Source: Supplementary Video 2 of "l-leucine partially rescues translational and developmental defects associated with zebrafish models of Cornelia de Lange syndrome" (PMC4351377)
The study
The authors inject 1- to 2-cell zebrafish embryos with morpholinos that reduce the cohesin subunits Rad21 or Smc3, or the cohesin loader Nipbla/b, or with a random control morpholino. They raise the embryos in medium with L-leucine, or with D-leucine as the inactive control, and compare development, growth and protein synthesis.

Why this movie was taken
The text cites the supplementary videos only as observations of the heartbeat of morphant embryos, viewed with a normal brightfield stereoscope. It shows part of one embryo in transmitted light, in a single panel. There is no fluorescent marker; the yellow-orange tone is not described as a stain or reporter. The file has no individual caption and the frames have no labels, so which morpholino and which leucine form were used, and whether this is a control, are not known. Age, frame interval, playback speed and scale are not given.

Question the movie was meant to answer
What do the heart and its surroundings look like in this living embryo, and how does the heart beat over time?

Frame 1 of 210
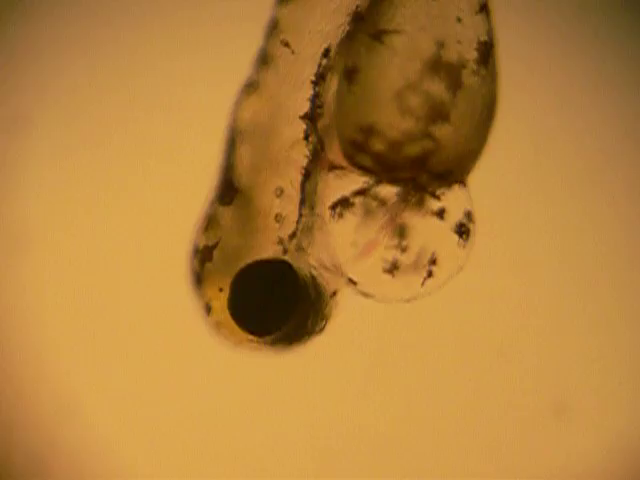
This zebrafish embryo has a heart of two chambers in series: blood returning over the yolk enters the atrium, passes to the ventricle, and is driven toward the gill arches and head. Pacemaker cells at the inflow normally start each beat, and gap junctions carry it through the muscle, so the atrium contracts before the ventricle. Cohesin and its loader Nipbl hold sister chromatids together and shape gene expression, including genes for heart formation and ribosome production; L-leucine can stimulate translation through TORC1. The movie asks how this heart beats, although the embryo's treatment is unknown.

The embryo has severe pericardial oedema: clear fluid balloons the sac between the yolk and the throat, its thin wall dotted with melanophores. Inside, the heart appears as a faint, narrow reddish strand rather than a compact, looped pair of chambers, so it is probably stretched or poorly looped; the red suggests haemoglobin-bearing blood. Weak pumping could cause the swelling, but so could faulty fluid balance or leaky tissue, and the swelling itself can stretch the heart. The densely pigmented eye and the two otoliths in the ear show that development has advanced, probably to two days or more, while much yolk remains. One frame cannot show whether the heart is beating.

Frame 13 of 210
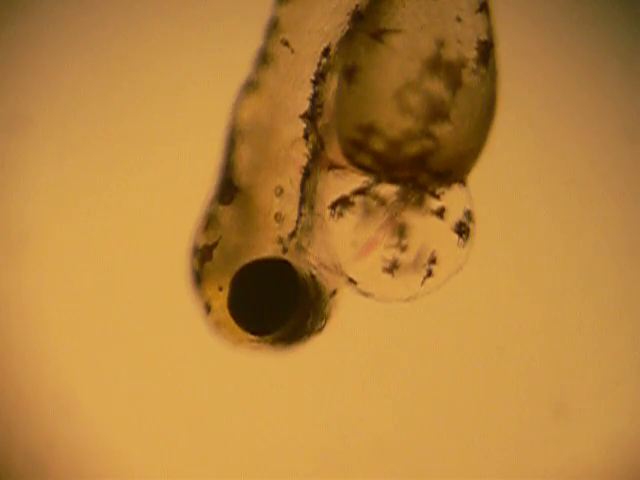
The heart makes no beat I can resolve in these first frames. Its two parts lie almost in a straight line: a spindle-shaped, blood-filled segment toward the head, presumably the ventricle, then a paler waist, then a dusky reddish segment running to the yolk, presumably the atrium. The ventricle looks redder after frame 1, but the venous blood where yolk meets trunk gains colour at the same step, so this is the image settling rather than a chamber filling. From then on the ventricle's width and redness stay nearly constant.

A pumping heart should show one chamber paling as the other darkens, because haemoglobin absorbs more light wherever red cells gather. That exchange is missing here, so the heart is either not contracting or contracting too little to see. The oedema does not change, as expected for fluid that builds up over hours.

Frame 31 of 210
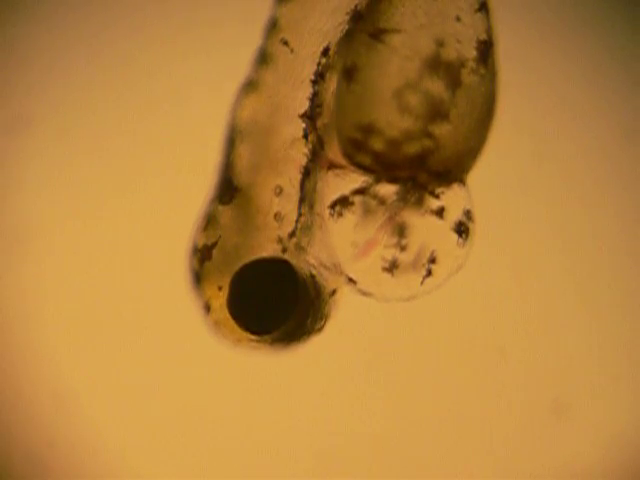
The heart stays still across this longer stretch, which makes a simple pause between beats less likely. The presumed ventricle keeps its spindle outline and its blood, and the atrial segment stays continuous with it behind the pale waist. Faint differences in redness along the tube appear equally in the tissue around it, and blood does not move from one end to the other.

In another embryo from the same paper, with a similarly swollen pericardium, the atrium and ventricle visibly trade blood about every 11 frames. If this embryo was filmed at a similar rate, one or two beats should have fallen in this interval. A view through fluid and a thin sac wall therefore does not by itself hide a heartbeat. The steady reddish patch where the yolk meets the trunk, near where the common cardinal vein runs, may be blood held on the venous side, though a still patch cannot show whether it flows.

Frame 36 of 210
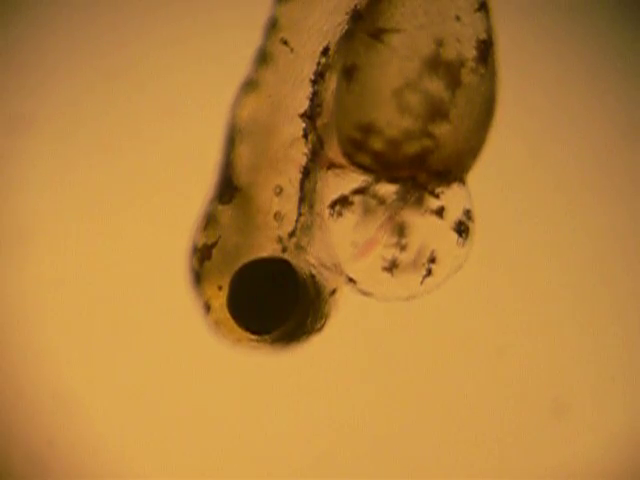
The heart completes no beat I can resolve over these few frames. The presumed ventricle keeps its place, its blood and nearly the same outline, and the atrial segment still leads back to the yolk. The slight differences along it are no larger than the flicker between neighbouring frames. These few frames alone could fall between contractions, but they extend the stillness seen so far.

The pericardial wall and its melanophores show no tug or pulse from the heart. A small stroke inside so much fluid would probably barely move the wall, so the wall is a weak witness; the unchanged blood in the chambers is the stronger one. The red patch where yolk meets trunk persists, consistent with blood held on the venous side.

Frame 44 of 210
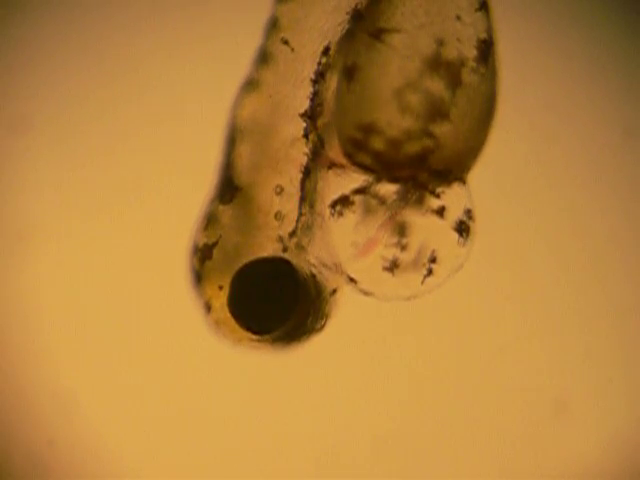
The heart again shows no filling-and-emptying cycle. The presumed ventricle remains red along its whole length, and the pale waist between it and the atrial segment stays in place, so blood is not seen crossing between the chambers. Small differences in how far the redness seems to reach are no greater than those in nearby tissue that holds no heart muscle.

The ventricle's steady colour means its blood is not being replaced or expelled in any amount visible here. That could reflect muscle that is not contracting, or one whose shortening is too small to move the walls visibly; these frames do not separate the two. The swollen pericardial sac and the red venous-side patch do not change.

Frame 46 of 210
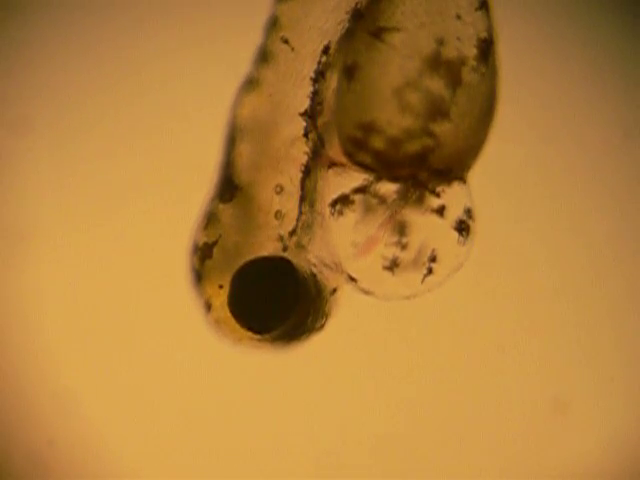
The heart does not visibly contract or refill over these two frame steps. The presumed ventricle stays red and narrow, and the atrial segment leading back to the yolk keeps its course. The marginal paling by the end is no more than flicker, so I would not read it as blood leaving the chamber.

So short a stretch could cover only part of one cardiac cycle and cannot by itself show arrest. It does fit the longer stillness before it: the blood in the ventricle stays where it was. The swollen pericardial sac and the red venous-side patch are also unchanged.

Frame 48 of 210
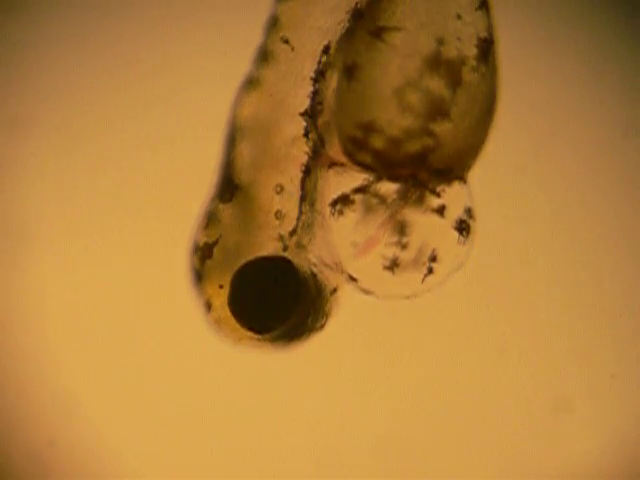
The heart again shows no contraction or refilling that I can separate from image noise over these two frame steps. The presumed ventricle keeps its narrow, blood-filled outline, and the paler strand still runs back to the yolk. The ventricle's red looks marginally cleaner at the end, but a change that small is not evidence of filling.

The head, eye and trunk also hold still, with no twitch of skeletal muscle, so body movement is not masking a heartbeat here. Together with the previous two steps, this gives a short run in which the heart holds nearly the same shape. That would fit a rest between beats or a stroke too shallow to resolve, and without the frame interval it cannot show a slow rhythm or arrest. The oedema and the venous-side red patch are unchanged.

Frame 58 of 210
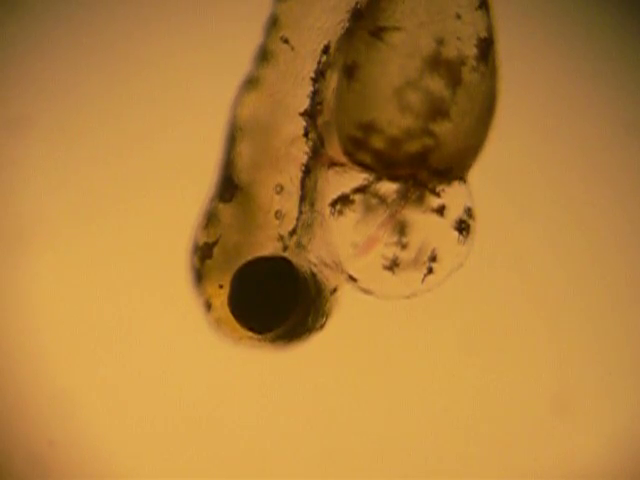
The heart still does not fill or empty visibly, although this interval is about as long as one whole beat in the beating embryos of the same paper. The presumed ventricle keeps its spindle of blood. The atrial segment looks at moments a little more distinct, but it gains no lasting redness and the ventricle does not pale in exchange.

The shading beside the ventricle changes slowly while the head, yolk and heart all drift together by a small fraction of an eye's width. This is a movement of the whole embryo or its dish, and it can make the thin chamber wall look sharper without any contraction. A heart that stays full through a stretch this long, with no alternation between its chambers, is probably arrested or very close to it, if the filming rates match.

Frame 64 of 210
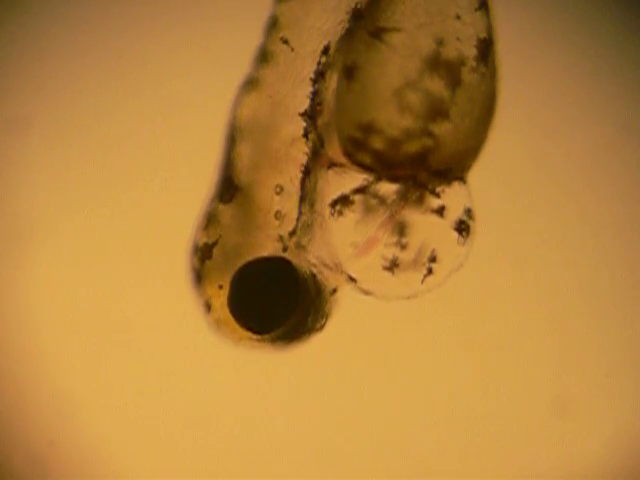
The atrial segment does not visibly pass blood on, and the presumed ventricle does not swell. The reddish tube persists from the yolk to the head-side segment with the pale waist between its two parts, and small differences in its contrast are no larger than flicker in tissue outside the heart.

Emptying of the atrium would need a matching gain of blood in the ventricle or in the veins behind it. Neither appears: the ventricle keeps its colour and the red venous-side patch is unchanged. This short interval is therefore more of the same stillness, and it offers no stroke from which to judge direction or rate.

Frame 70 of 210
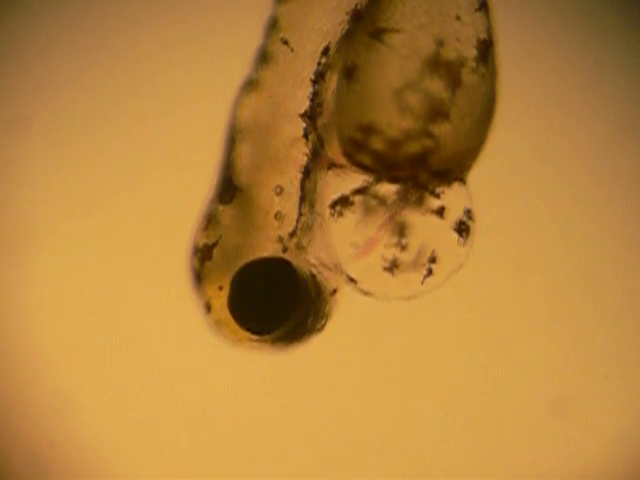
The heart does not refill in this interval; what improves is mainly the clarity of the picture. The presumed ventricle and the atrial segment become slightly better defined together, while the melanophores on the sac wall also look crisper and the whole embryo shifts slightly. Blood passing through a two-chambered heart would instead redden the chambers in turn.

The ventricle was already full of blood and remains so, with the same spindle shape and the same pale waist behind it. The absence of any alternation again argues against visible pumping, though six frame steps alone could miss a slow beat. The pericardial oedema and the venous-side red patch do not change.

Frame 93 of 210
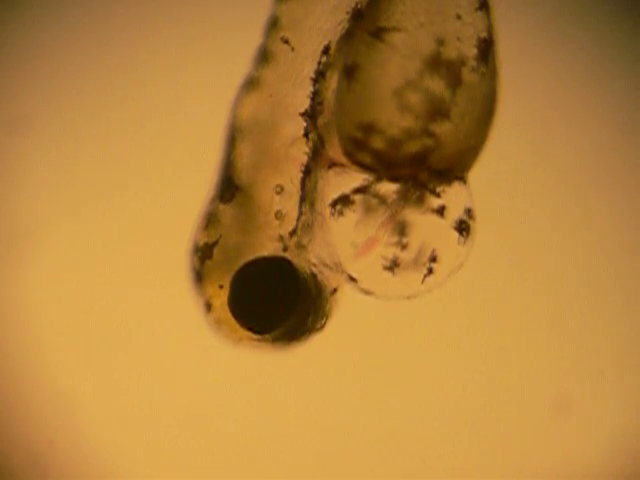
The heart remains still through a stretch that would hold about two beats of the other embryos in this paper, if they were filmed at a similar rate. The presumed ventricle keeps its position, its spindle outline and its blood from beginning to end, and the atrial segment keeps its own dusky redness. No state in which one chamber is full and the other pale appears even once.

The small differences in the streak are shared by tissue outside the heart, so they are not evidence of a shallow cycle. Retained blood means that red cells reached this ventricle at some time, probably through earlier beating or slow passive filling, but no ejection is visible now. The oedema and the venous-side blood patch do not change.

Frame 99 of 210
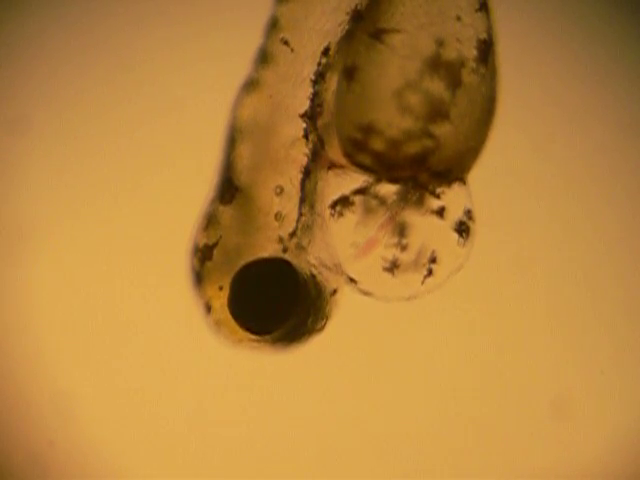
The heart does not beat visibly here; the embryo moves as a whole. Eye, yolk, sac and heart all shift together, mainly along the head-to-tail direction, by about 2% of the eye's diameter, which is roughly a sixth of this thin ventricle's width. A shift that small is easy to miss in the large head, but it can change how the narrow red streak looks from frame to frame.

Once the heart is compared with the tissue around it, the presumed ventricle keeps its length, outline and blood, and the atrial segment does not change in the opposite sense. The trunk does not bend, so this is more probably the dish moving than a muscle twitch. The oedema is unchanged.

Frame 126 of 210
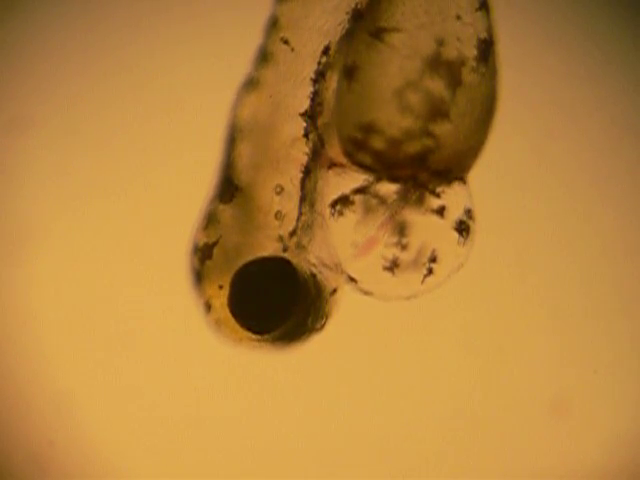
The heart stays still for another stretch long enough for about two beats at the pace seen in the other embryos, assuming a similar filming rate. The presumed ventricle keeps the same blood-filled spindle, and the paler waist still separates it from the atrial segment. Every neighbouring frame shows the same arrangement, so beats are not simply falling between widely spaced views.

Because the chamber neither pales nor changes width in a cycle, the heart is probably arrested or contracting very little, rather than beating with a moderately weak stroke. The cause is not shown: muscle failure, absent pacemaker activity, or the conditions of filming such as cold or anaesthetic could all stop a heart. The pericardial sac neither swells nor shrinks, and the red venous-side patch persists.

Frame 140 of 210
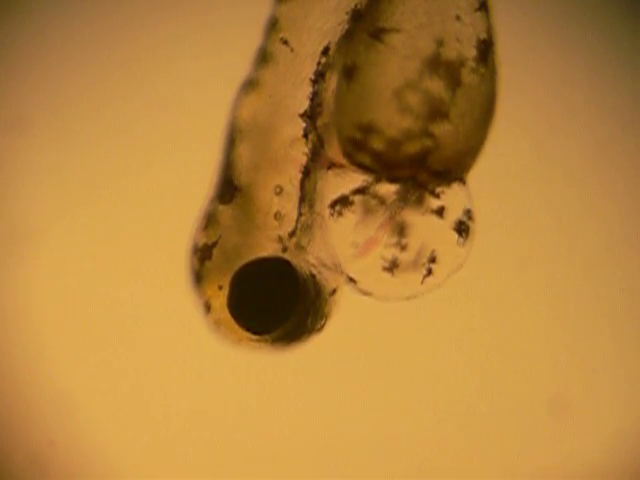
The heart shows no change of its own, while the whole embryo makes a small jolt and then settles. Head, yolk, sac and heart move together early in the interval, and tissue well away from the heart flickers at the same moment. The body does not bend, so this is probably a movement of the dish and not a heartbeat or a trunk contraction.

Before and after the jolt the presumed ventricle holds the same blood and the atrial segment keeps its place. Even mechanical disturbance is followed by no visible beat. Fluid and blood stay where they were, with the oedema and the red venous-side patch unchanged.

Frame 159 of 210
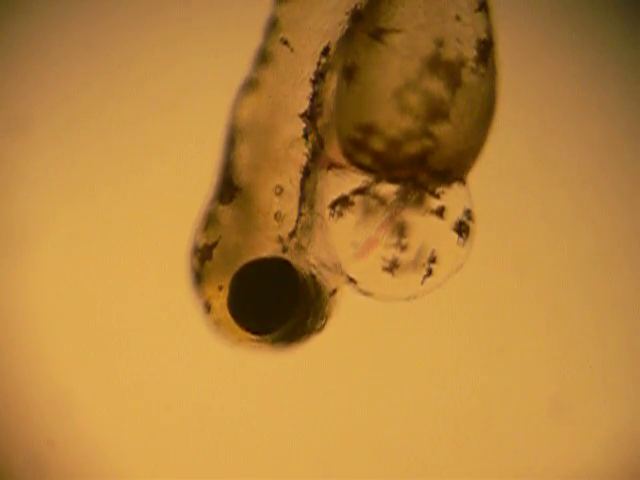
The heart keeps the same form through this interval and does not move between two states. The presumed ventricle remains a narrow, blood-filled spindle and the atrial segment stays dusky red behind the pale waist. Its outline looks slightly slimmer by the end because the shading beside it changes slowly; the depth of colour inside the chamber holds.

A slow one-way change of shading is not a contraction, which should reverse within a beat. A relaxing, filling heart should also draw blood into the atrium first, and no such gain is seen. The sac wall and its melanophores show no pulse even along the free edge, consistent with a heart that sends no visible stroke into the surrounding fluid.

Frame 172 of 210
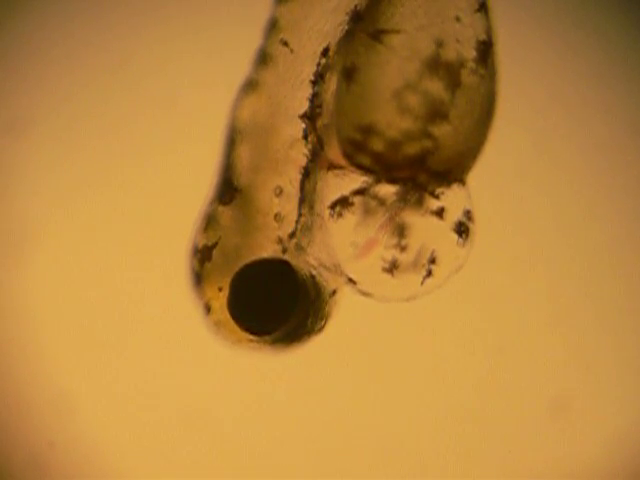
The heart does not visibly shift blood from one part to the other. The presumed ventricle keeps its spindle of blood and the atrial segment remains joined to it, while the whole embryo drifts slightly and carries both with it. Changes in how compact the streak looks are no greater than this drift and flicker can produce.

Blood retained in both chambers together, with no exchange between them, fits stasis better than a weak but working pump. The free edge of the pericardial sac does not pulse and the venous-side blood persists, so nothing along the path from vein to heart visibly changes over this interval.

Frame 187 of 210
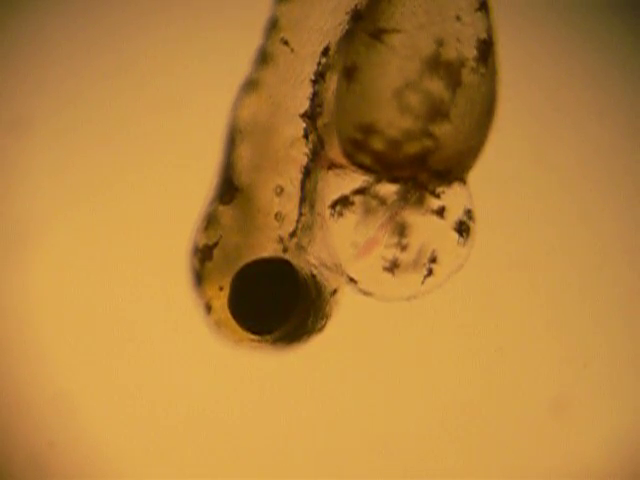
The heart holds a steady amount of blood and completes no beat I can resolve. The presumed ventricle and the atrial segment both stay reddish, and the pale waist between them persists. Any apparent gain in redness is within flicker, and no matching loss appears in the other chamber or in the venous patch.

The interval is longer than one beat of the other embryos filmed for this paper, if their filming rates match, and every frame of it shows the same full ventricle. A brief contraction that clearly narrowed the chamber would therefore have been caught. The head, yolk and sac move together by a trace, and the oedema does not change.

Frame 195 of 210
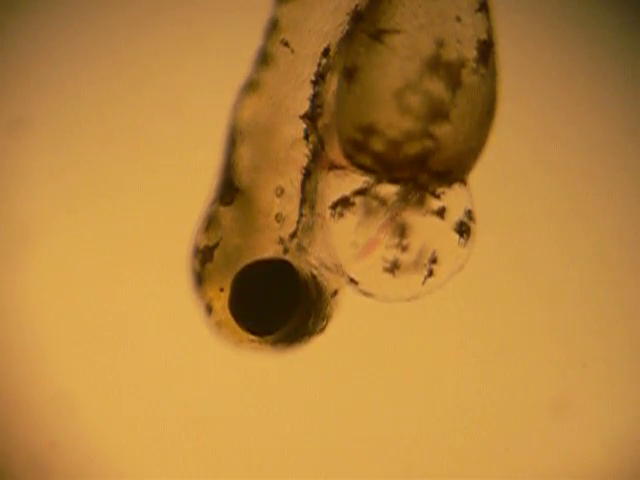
The heart does not change shape beyond the drift of the whole embryo. The presumed ventricle stays about the same width and keeps its blood throughout, and no blood is seen leaving toward the gill arches or entering from the atrial segment.

The head moves slightly more than the yolk, so the embryo is turning a little as well as drifting. This can slim or thicken the look of a narrow tube and must not be mistaken for ejection. The oedema and the venous-side blood look unchanged, and nothing here suggests that the heart is sustaining circulation, although flow in the small vessels is not resolved.

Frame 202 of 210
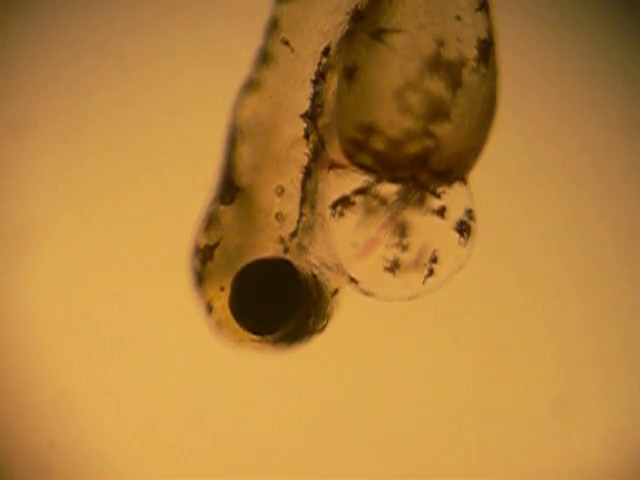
The heart shows no ejection or refilling over this interval. The presumed ventricle remains filled and keeps its width, the atrial segment remains a dusky reddish band, and the two do not alternate. The small variations in redness come while the whole embryo is still drifting and turning slightly, and nothing in them repeats.

A narrow heart that always looks full could in principle still move a trace of blood, but the order expected of a beat, atrium first and ventricle second, is not present even faintly. The free sac wall shows no pulse, and the oedema and venous-side blood are unchanged.

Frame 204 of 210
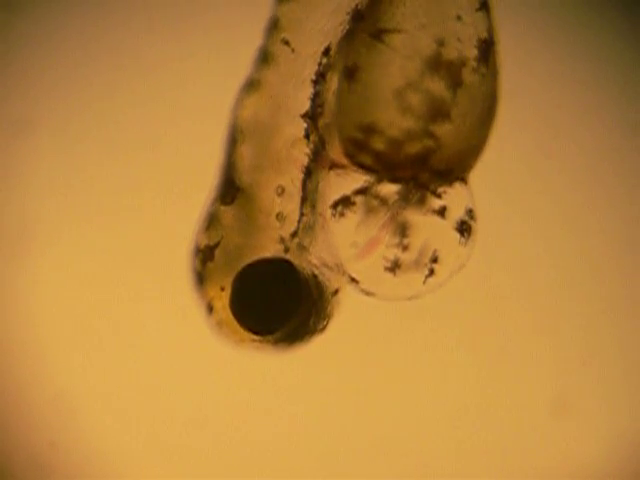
The heart completes no beat I can resolve over these two frame steps. The presumed ventricle keeps its blood and its place, with the pale waist and atrial segment still behind it. The melanophores on the sac and yolk look crisper at the end, so the slightly sharper streak is probably image quality rather than blood moving.

There is no trunk bending that could hide a heartbeat. Two steps alone cannot show arrest, but they continue the same full, unchanging ventricle. The oedema and the venous-side blood are unchanged.

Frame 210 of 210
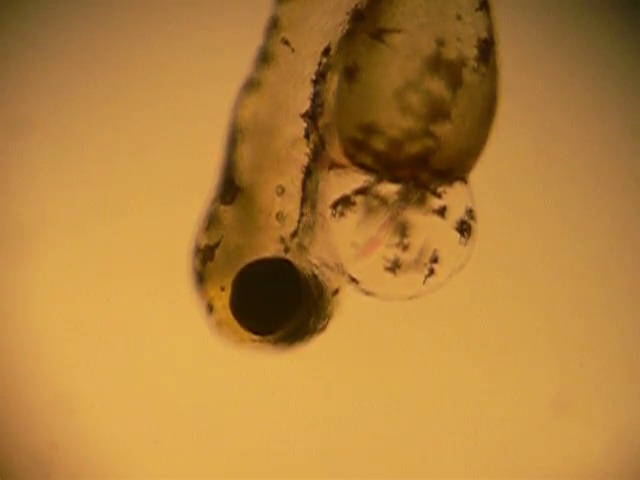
The heart ends the movie as it began, a nearly straight, blood-filled tube with no resolvable beat. The presumed ventricle, the pale waist and the atrial segment keep their places in this last stretch, and the venous-side patch keeps its blood.

Across the whole movie no rhythm appears in either chamber beyond that of the surrounding tissue. A rhythmic change of about 5% in ventricle size, or a single brief contraction of about 20%, should have been visible, so the heart is probably arrested, or contracts less than that. In other work, zebrafish embryos survive several days without circulation (PMC7554775), so an intact-looking head and eye do not argue against arrest. The severe oedema may be a result of failed pumping or part of its cause. With age, treatment and filming conditions unknown, the movie cannot tell whether this heart never beat well, recently stopped, or was slowed for filming, nor link it to cohesin loss or leucine.

